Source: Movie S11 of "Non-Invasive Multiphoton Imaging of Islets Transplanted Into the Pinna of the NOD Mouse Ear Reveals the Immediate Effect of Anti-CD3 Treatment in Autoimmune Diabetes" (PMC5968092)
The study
The authors use multiphoton microscopy in living, anaesthetised NOD mice, a model of autoimmune (type 1) diabetes, to film immune cells infiltrating pancreatic islets, either grafted into the ear pinna or in the native pancreas, and test what a non-Fc-receptor-binding (aglycosyl) anti-CD3 antibody does.

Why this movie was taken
It shows an infiltrated islet in the surgically externalised pancreas of a NOD-hCD2-GFP mouse after i.v. injection of 20 µg of the antibody; a companion movie covers the period before injection. Single panel. T cells are green (GFP) and blood vessels red (injected quantum dots). Collagen (second harmonic signal) is blue according to the caption, but the fibres look grey-white in these frames. Z-stacks 54–67 µm deep in 2 µm steps, one every 40 s; the printed clock runs from 0 to 59 min 20 s. The methods say imaging restarted no more than 5 min after injection. Scale bar 50 µm.

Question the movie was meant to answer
How do islet-infiltrating T cells in the native pancreas behave during the hour after anti-CD3 injection?

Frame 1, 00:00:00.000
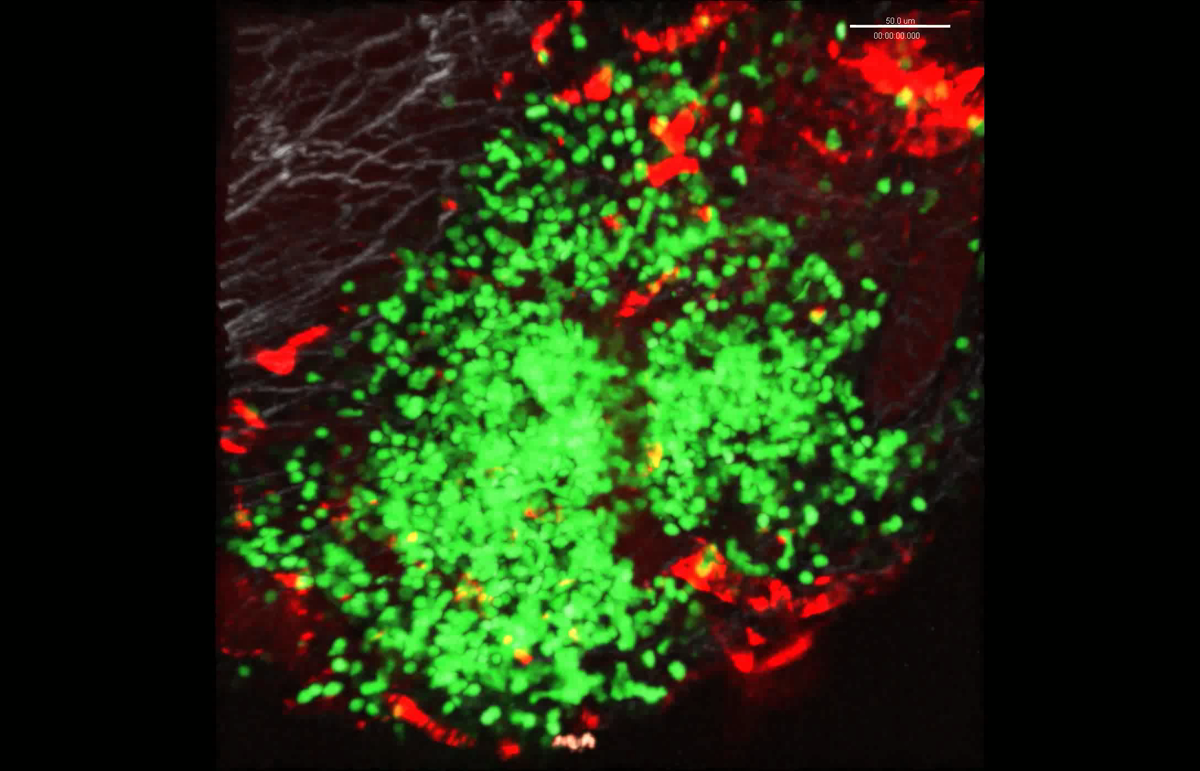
In this NOD mouse, autoreactive T cells have invaded a pancreatic islet, where in type 1 diabetes they recognise β-cell antigens presented on MHC, by β cells themselves or by local antigen-presenting cells. Effector T cells normally crawl through such tissue and slow or stop where their T-cell receptors engage antigen. Anti-CD3 binds the CD3 chains of that receptor complex. Without Fc-receptor binding it should be cross-linked poorly, so it could deliver a weak signal, interfere with antigen recognition, or both. The next hour tests whether the cells slow, speed up, round up, leave or disappear.

The infiltrate is already heavy. hCD2-GFP T cells pack into two dense masses, touching so closely that individuals blur together in the projected stack, and thin out into separate cells at the margin. Darker gaps between the masses probably hold unlabelled endocrine cells, stroma or vessels; β cells carry no marker here. Quantum dots mark vessel segments mainly around the infiltrate, though some compact patches could be phagocytes that took up dots. Collagen fibres form a mesh in the connective tissue alongside.

Many marginal cells are round, but some are elongated, a shape that suggests crawling. One frame cannot show speed, and the antibody may already have been circulating for several minutes, so this is not an untreated baseline.

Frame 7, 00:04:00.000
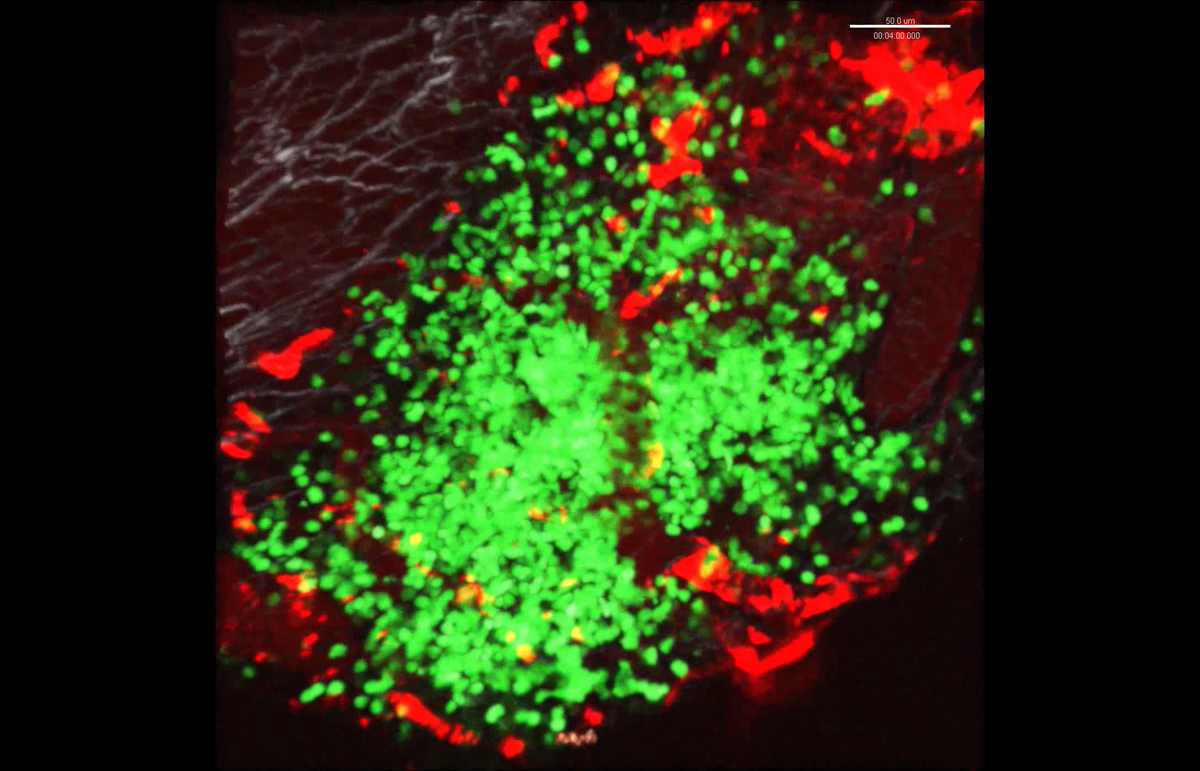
The antibody has not yet frozen or emptied the infiltrate: a minority of T cells crawl and change shape while most stay put. The first two minutes are unreliable, because vessels and collagen also change appearance between scans as the imaged depth settles, so only later movement is secure. From 2:40, one T cell at the collagen-facing margin touches a quantum-dot-bright spot and has slipped past it in just over a minute. Several cells nearby stand in a file, perhaps along a capillary or matrix track, though whether they assembled there or came into the imaged depth is unclear. Round cells around them keep their places.

Such movement requires working actin and myosin, so any CD3 signal is not imposing a uniform stop. The stationary majority may be held by antigen contact, resting between steps or confined by neighbours; their shape cannot separate these. In another mouse diabetes model, untreated T cells inside islets also spent over 80% of time points below 3 µm/min (PMC5778106), so stillness alone does not implicate the antibody. The two dense masses keep their outlines, although crowding could hide movement inside them. Four minutes without a baseline cannot show whether speed has changed.

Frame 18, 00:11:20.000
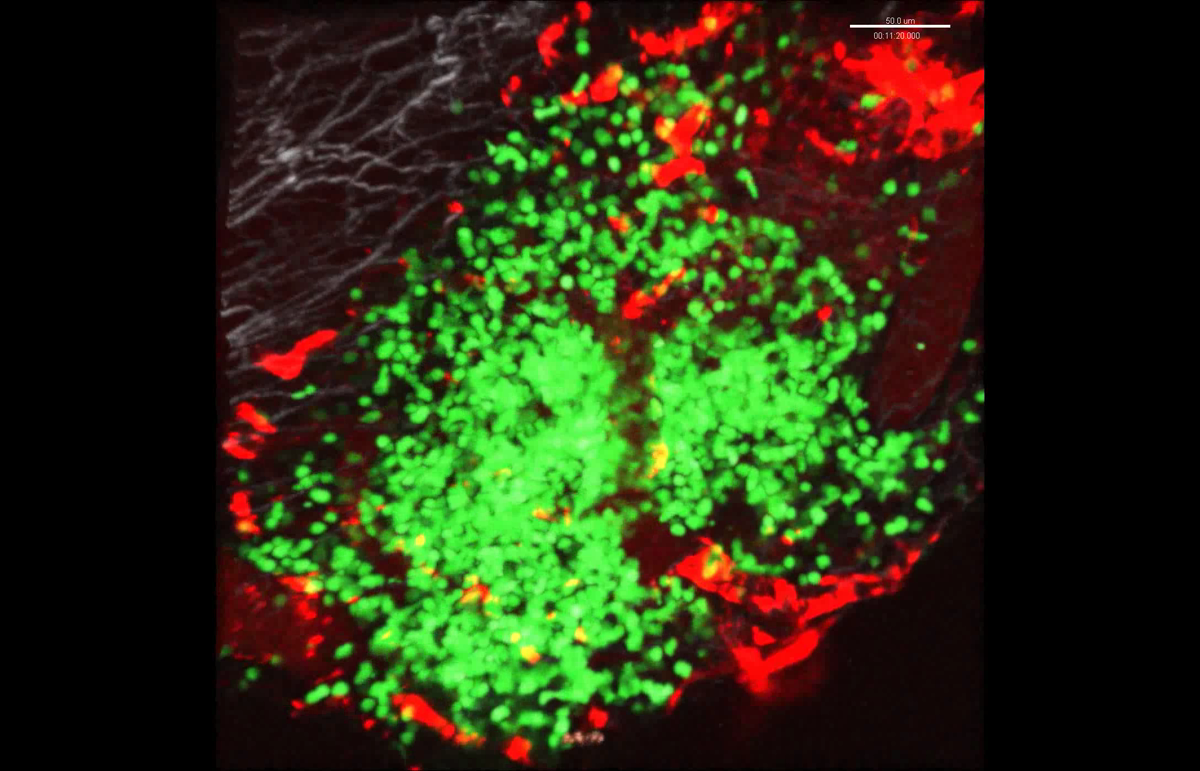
The infiltrate is now strikingly settled: about 80% of resolved T-cell positions hold to within 2 µm over any two minutes, while a minority keep crawling. The antibody has therefore imposed no complete arrest, but most cells are held or resting. The file of cells noted earlier loosens and breaks up, suggesting temporary traffic or chance alignment rather than a fixed chain. Movement concentrates along the collagen-facing margin, where T cells change shape and neighbours, and elongated cells appear in the sparse tissue on the opposite side. There, a pair of round cells barely moves relative to nearby landmarks, as does a bright round cell at the infiltrate's edge.

At 11:20 a small T-cell streak appears for a single scan inside the broad, faintly dot-filled tube beside the smaller mass. A cell present for under 40 seconds there is best explained as a circulating T cell, so this tube is probably a perfused vessel.

That flow, and the crawling cells, make a general loss of oxygen or energy unlikely. Local differences in antigen, chemokine or antibody access, or in the T cells themselves, probably contribute to who moves. Both dense masses persist, with no obvious emptying or mass death, though the projection could hide modest turnover.

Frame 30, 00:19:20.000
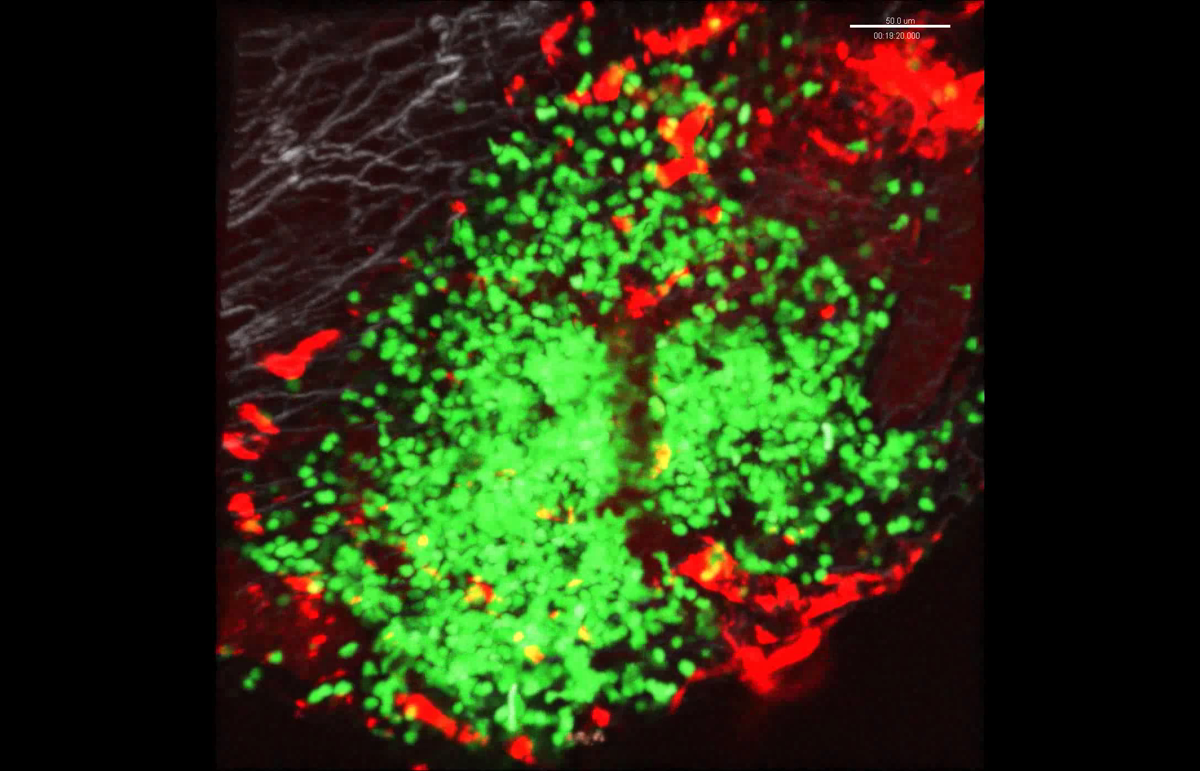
T cells are still crawling at very different speeds about 19 minutes in, and two individuals make this clear. One slim, pale cell moves along the outer flank of the smaller dense mass from about 15 minutes, covering just over 20 µm in 4 minutes, about 5.5 µm/min. Another appears at 12:40 beside a quantum-dot patch at the base of the larger mass, bends over the patch by 13:20, then draws itself into a rod about 20 µm long and pulls away toward the infiltrate at only a few µm/min. It may have left a vessel, or merely crawled past a dot-laden phagocyte. In other NOD islets full extravasation took a median of about an hour (PMC6365440), so at most the last step is visible. Such stretching suggests squeezing through a narrow gap or along a track. Their paleness leaves their identity less certain, since it implies signal in the collagen channel too.

Brief single-scan T cells in the large tube at 12:40 and 16:00 again suggest circulating cells. Meanwhile the pair of round cells in the sparse tissue and a bright round cell beside the dense mass have hardly moved, while margin neighbours reshuffle. Prolonged holding, perhaps by antigen contact, now seems likelier than a brief pause, although low intrinsic motility would look the same. Both masses persist.

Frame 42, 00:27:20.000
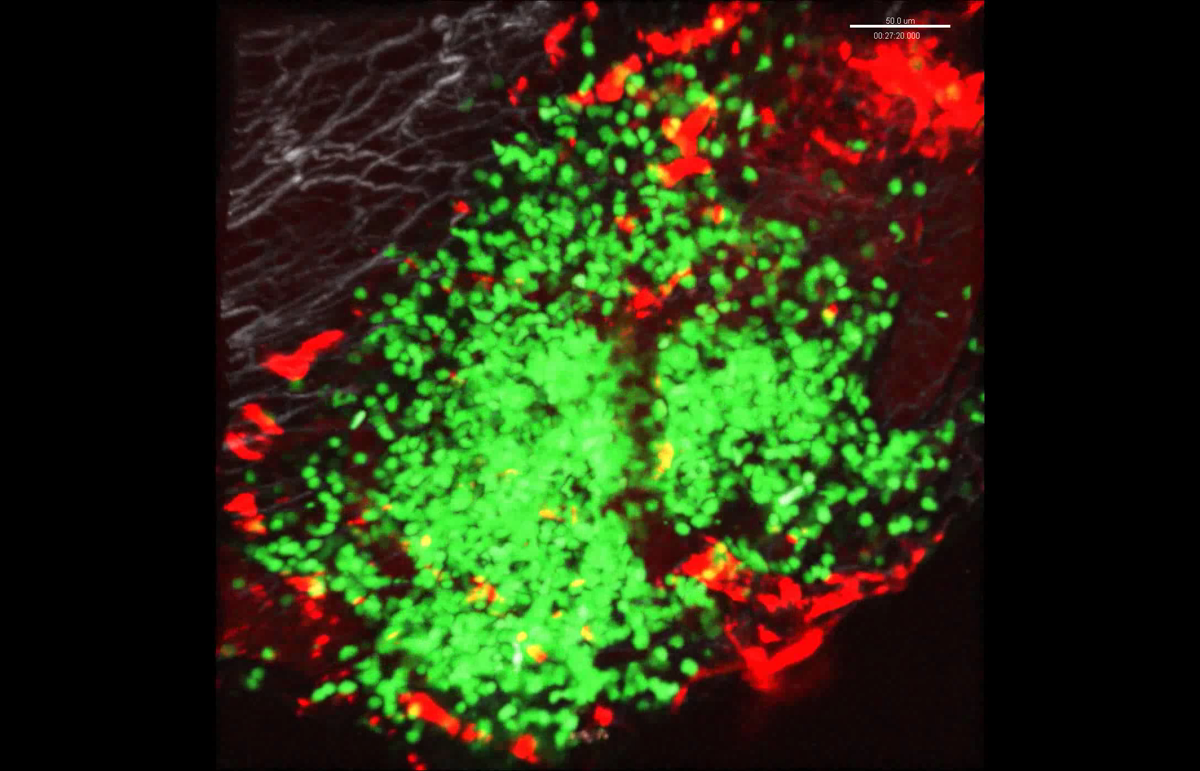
T cells in the infiltrate are moving in bouts, switching between crawling and pausing, as earlier suspected. A pale, elongated cell comes into view at the collagen-facing margin at about 20:40, covers nearly 20 µm by 23:20, then holds its place for 4 minutes while still rod-shaped. What probably looks like the same flank cell as before turns along the dense mass, stretches out and likewise slows. Elongation alone is therefore a poor sign of speed. The pauses may reflect antigen contact, a tight gap or intrinsic stop-and-go migration; a partial CD3 signal is possible but unproven.

The thin rod near the opposite edge advances about 25 µm into the crowded tissue and shortens to a compact body, as expected if it has cleared a constriction, perhaps by contracting its rear. The paired round cells still hardly move. T-cell signal briefly overlaps a quantum-dot spot at the margin, perhaps through passing contact or simply overlap in depth. Both masses persist, with no visible emptying.

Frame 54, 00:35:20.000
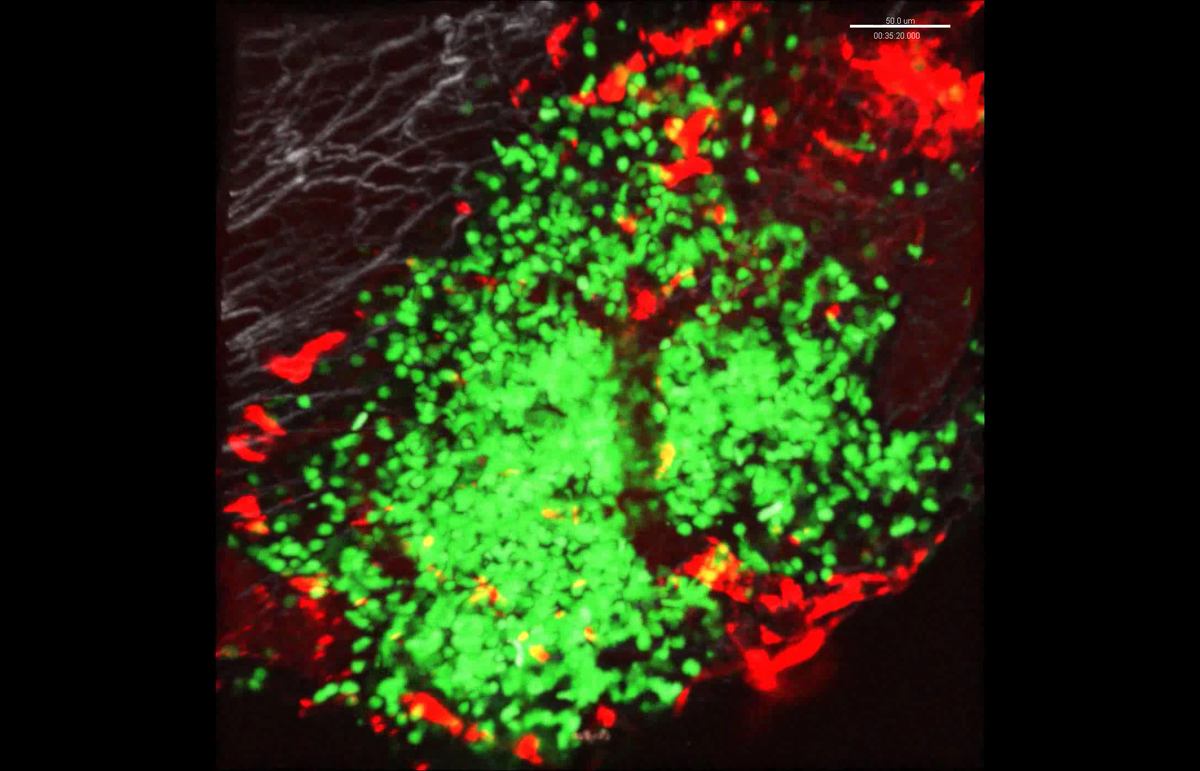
The T cells remain in a mixed state at 35 minutes, with movers and non-movers side by side. In the sparse tissue, a T cell within about 25 µm of the immobile round pair stretches out at about 30:40 and moves roughly 13 µm in two minutes to the end of a short quantum-dot-filled capillary. It then stays there, compact but still changing outline, while the pair holds its place. Poor antibody access or oxygen across that patch is therefore a less likely reason for the pair's arrest. Differences between the cells, or antigen contact held by the pair, fit better.

The pale cell on the flank of the dense mass creeps about 14 µm in 8 minutes, roughly 1.7 µm/min against about 5.5 µm/min earlier. The pale rod at the collagen-facing margin has now stayed put for about 12 minutes without rounding, perhaps wedged or adherent. These two slow cells do not represent the population: about 72% of resolved T-cell positions now hold over two minutes, against 80% before 11 minutes, so T cells are on the whole moving slightly more, not less. A building arrest signal through CD3 is therefore not what the infiltrate as a whole shows. Both masses persist without visible loss.

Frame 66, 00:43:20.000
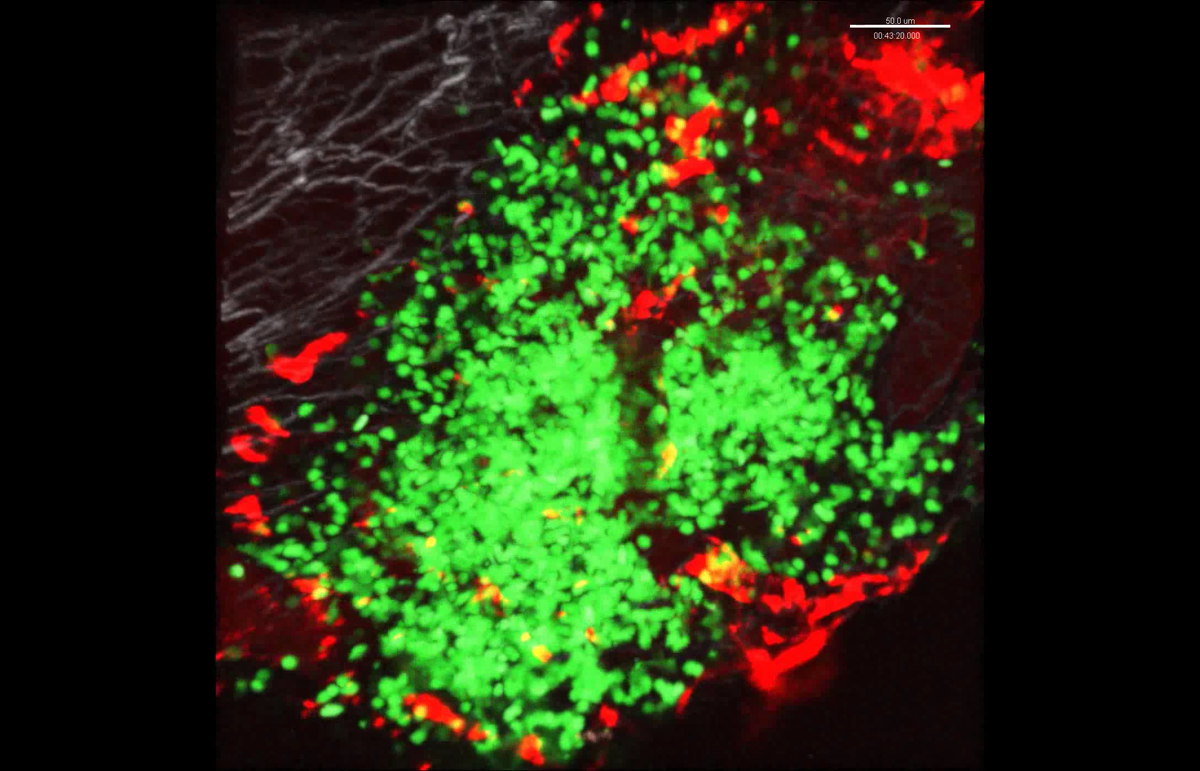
T cells deform and move more at 43 minutes than earlier, so any CD3 signal has not switched off their motility machinery. About 70% of resolved T-cell positions now hold over two minutes, continuing a slow decline from 80%, while vessels and collagen stay equally steady. In the narrow gap between the loose zone and the larger dense mass, beside a compact quantum-dot patch, T-cell signal draws into a thin bridge from 40:40. By 43:20 the bridge is shorter and ends in a compact body whose tip overlaps a quantum-dot spot. This looks like a cell squeezing through the gap, though neighbours overlapping in depth could also produce it. At the collagen-facing margin, T-cell signal comes to overlap another dot spot within the last 80 seconds, suggesting arrival at a vessel or dot-laden phagocyte.

The pale flank cell shortens at 36:40, is round at the edge of the dark pocket below the smaller mass at 37:20, and is gone by 38:00. It probably left the imaged slab; no fragments remain, and one disappearance is not evidence of death. The pale margin rod has now stayed put for about 20 minutes, making firm adhesion or wedging likelier than an ordinary pause. The round pair also holds. Both dense masses persist, so any exit or loss is too small to see here.

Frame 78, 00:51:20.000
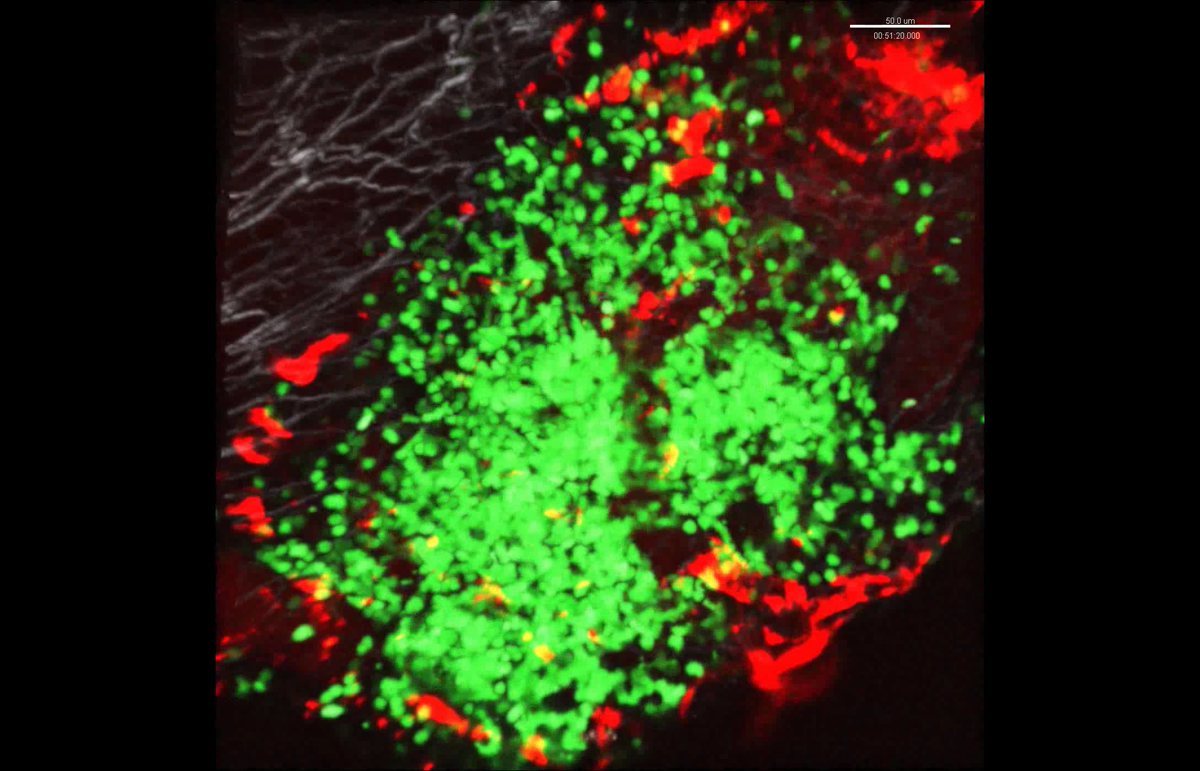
T cells keep loosening their positions at 51 minutes: about 67% of resolved positions now hold over two minutes, and some contacts last only minutes. The T-cell signal overlapping the quantum-dot spot at the collagen-facing margin fades by 44:40 and is gone by 46:00, so that "arrival" is better read as a brief contact, or passing at another depth. A pale round cell near the compact dot patch in the central gap creeps steadily toward the patch, about 11 µm in 7 minutes. The round pair stays put, as does the pale margin rod, now still for about 28 minutes.

A quantum-dot strand lights up through the base of the larger mass at about 46:00 and is gone by 47:20, while cells and dot spots beside it keep their places. That on-and-off pattern fits a capillary that briefly fills, although a small depth shift is not excluded. At 46:00 three pale round bodies also line the central cleft for one scan only. They could be T cells passing in a vessel, or one cell caught in several optical planes.

The dark pocket beneath the smaller dense mass has been there since the start; T cells cross it at 46–49 minutes and it clears again, with no net widening. No fragmenting cells are evident. Both masses persist, so nothing here shows depletion.

